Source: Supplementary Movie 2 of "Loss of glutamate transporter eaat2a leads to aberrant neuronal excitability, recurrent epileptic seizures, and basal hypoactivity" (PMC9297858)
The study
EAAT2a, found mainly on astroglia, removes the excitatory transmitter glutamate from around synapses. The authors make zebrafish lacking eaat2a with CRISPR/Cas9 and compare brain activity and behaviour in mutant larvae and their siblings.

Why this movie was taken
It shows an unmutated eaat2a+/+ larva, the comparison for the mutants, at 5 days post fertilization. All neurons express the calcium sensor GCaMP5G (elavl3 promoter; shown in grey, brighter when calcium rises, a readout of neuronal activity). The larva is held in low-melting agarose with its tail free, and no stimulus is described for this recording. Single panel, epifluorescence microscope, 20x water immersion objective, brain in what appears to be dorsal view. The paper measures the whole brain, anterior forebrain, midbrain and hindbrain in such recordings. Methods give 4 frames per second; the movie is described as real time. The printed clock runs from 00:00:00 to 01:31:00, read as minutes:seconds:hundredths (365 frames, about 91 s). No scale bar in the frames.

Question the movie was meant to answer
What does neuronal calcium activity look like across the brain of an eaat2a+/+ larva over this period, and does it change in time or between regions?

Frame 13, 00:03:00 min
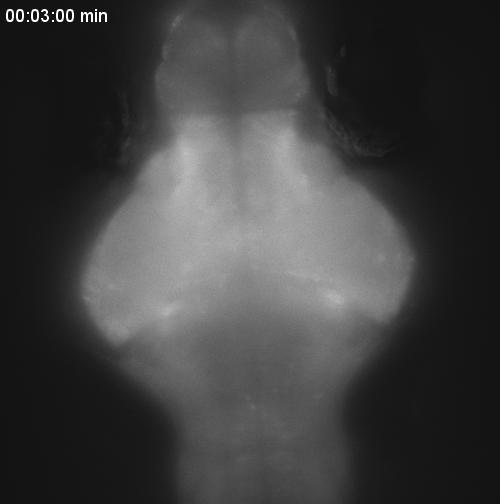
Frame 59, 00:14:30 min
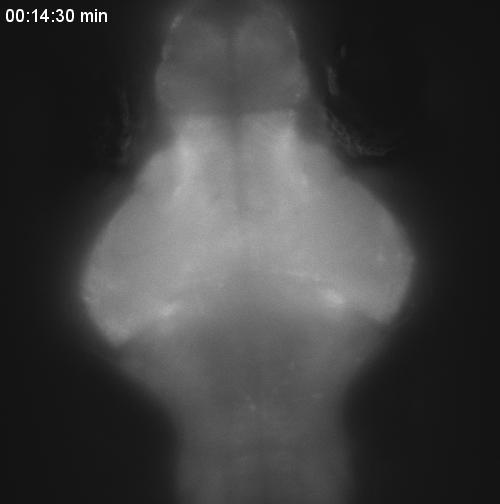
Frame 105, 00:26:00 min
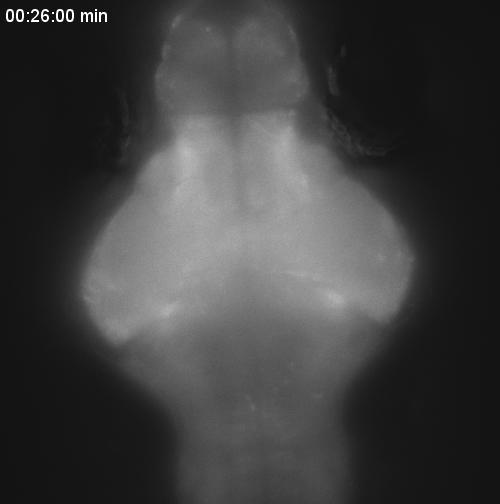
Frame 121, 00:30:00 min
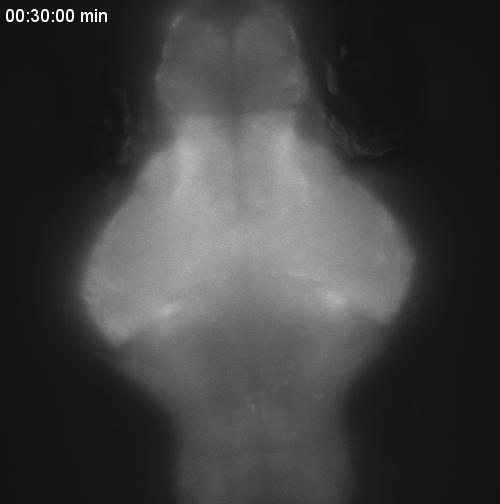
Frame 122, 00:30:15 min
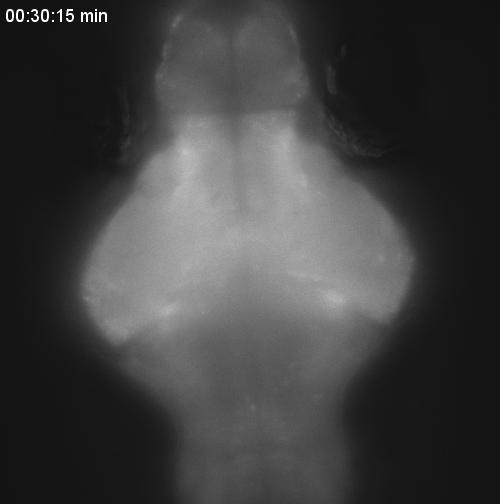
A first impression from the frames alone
Every shared calcium rise begins with a jerk at an eye, and the moving eye switches partway through. Seen: frame-by-frame notes pair each shared rise (about 3, 30, 33.5, 50, 60 and 61.75 s) with an inward jerk at an eye within a frame or two, followed by slow drift back. The same eye moves in the first three events, the other near 50 and 60 s, and both at the last. Midbrain and hindbrain stay in place before 60 s, so focus does not explain those rises. Established: hindbrain circuits time and generate spontaneous larval saccades, and eye position leaks back. Inference: much of the large-scale 'spontaneous' activity in a control brain may be oculomotor command, efference copy or visual reafference. Three same-side events in a row are notable because spontaneous saccades often alternate sides.

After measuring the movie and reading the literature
Control fish's brain flashes accompany eye turns
In one unmutated zebrafish larva, all five quick eye turns seen in the first minute came with a calcium rise in hindbrain and midbrain, and near the midline at the back of the hindbrain the rise was stronger on the side the eyes turned toward.

What could not be tested comes first: the tail is out of frame, there is one fish, and no other movie shows trackable eyes with neuronal calcium (0 of 4 opened).

Within that limit, the pairing the first reader saw is real. Before the large struggle at about 62 s, five abrupt eye steps occur (2.75, 30, 33.5, 50, 60 s). All five coincide with one of six hindbrain rises (circular shift p = 0.012). The right-image eye moves as a rotation while the tectum stays put, then the eye drifts back over seconds.

Two parts of the finding fail. Not every rise has an eye step: one of six, at 41.25 s, goes with a body twitch, and later small rises have none. And the moving eye does not simply switch. Gaze turns one way three times, then the other way twice; the second eye turns the same way, though its strip is too narrow to prove it. Larval saccades are unequal between eyes, and 22.9% of successive ones repeat direction, so three in a row is unremarkable.

The rises are not a by-product of eye position. At 40 s the eye is still 1.3 px from rest while the hindbrain is back near baseline. In a strip near the midline of the rear hindbrain, the gaze side is brighter in 5 of 5 events, in three of three rows, and the twitch shows no side. Across frames, gaze and side difference correlate at 0.78 (shift p = 0.004). This does not hold everywhere: lateral strips match in 1 to 3 of 5, one row is mostly reversed, and the front hindbrain is biased to one side. The region was picked after a first look, and the event at 60 s includes brain motion. Mapped saccade neurons on the gaze side make the medial pattern expected.

I read these as spontaneous saccades with linked hindbrain and midbrain activity. Turn attempts are plausible, since tail beats mostly follow gaze, but they are not seen. Command, efference copy and feedback cannot be ordered at 4 Hz.

The source paper, in the passages and figures examined, links neither eye movement nor twitches to its calcium signal. In this movie, removing event windows halves mid- and hindbrain fluctuation but leaves the forebrain unchanged. Whether fewer movements explain lower mutant "basal activity" is untested. The biology is known from Wolf 2017 and others; what remains is a caution about one control baseline.

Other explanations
1. Passive eye displacement by body twitches: about 5% for the five events. Against: rotation fit, tectum still, sustained drift. For: left-eye motion fits translation well at 50 and 60 s. It does explain 41.25 s and much of 61.75-63 s.
2. Focus or motion artefact: about 3%. Against: rear hindbrain still through 50 s, calcium outlasted by eye offset, sidedness. For: brain motion at 60 s.
3. Eye movement with no swim command: about 25%. For: rear hindbrain still in 4 of 5. Against: broad bilateral rises; a twitch without gaze step gives a smaller rise at the hindbrain edge.
4. Visual feedback under bright excitation light: may add to midbrain rises (30 s: L 4.3%, R 1.4%), but sidedness there is inconsistent. Untested.
5. Unrecorded stimulus driving eye and brain: about 5%, cannot be excluded.
6. Chance: shift p = 0.012.

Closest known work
Nearest: PMC5608914 (opened, passages; Wolf 2017). Larvae in agarose, eyes and tail tracked: over 85% of turning tail beats go in the gaze direction, 60.2% within 1 s of an ipsiversive saccade; secondary saccades counter drift; gaze-tuned hindbrain maps. Same: saccades with hindbrain activity on the gaze side. Differs: light-sheet, many fish, tail seen.
PMC8209155 (opened, passages): conjugate-saccade neurons mostly ipsiversive in r4-6, contraversive ones fewer.
PMC5050213 (opened, passages): 5-6 dpf, larger nasal-to-temporal saccades, drift constants 1.8 and 3.8 s; ours of 6.4-6.9 s are longer.
PMC8260785 (opened, passages): 22.9% of successive saccades repeat direction, median fixation 11.4 s.
PMC4841782 (opened, passages): chains of same-side turns, ARTR active on the turn side.
Left as new: only that control-baseline fluctuation in this epilepsy-model movie is event-locked to gaze shifts.

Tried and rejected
Whole-eye correlation search lost lock at 33.5 s and in the struggle; replaced by small patches, two of which slip briefly at 33.5 s.
Contralateral midbrain sidedness: inconsistent.
Front and lateral hindbrain sidedness: does not follow gaze (3/5, 3/5 in front; 1/5, 3/5, 3/5 lateral).
Eye jumps behind 77-90 s rises: none.
Forebrain locked to jumps: no (p = 0.3).
Mutant comparison and swimming movie: cannot test.
Repeated frames: none.
Earlier comparison of 0.62% with the mutant mean 0.63 in Fig. 4j dropped: ROI and window differ.

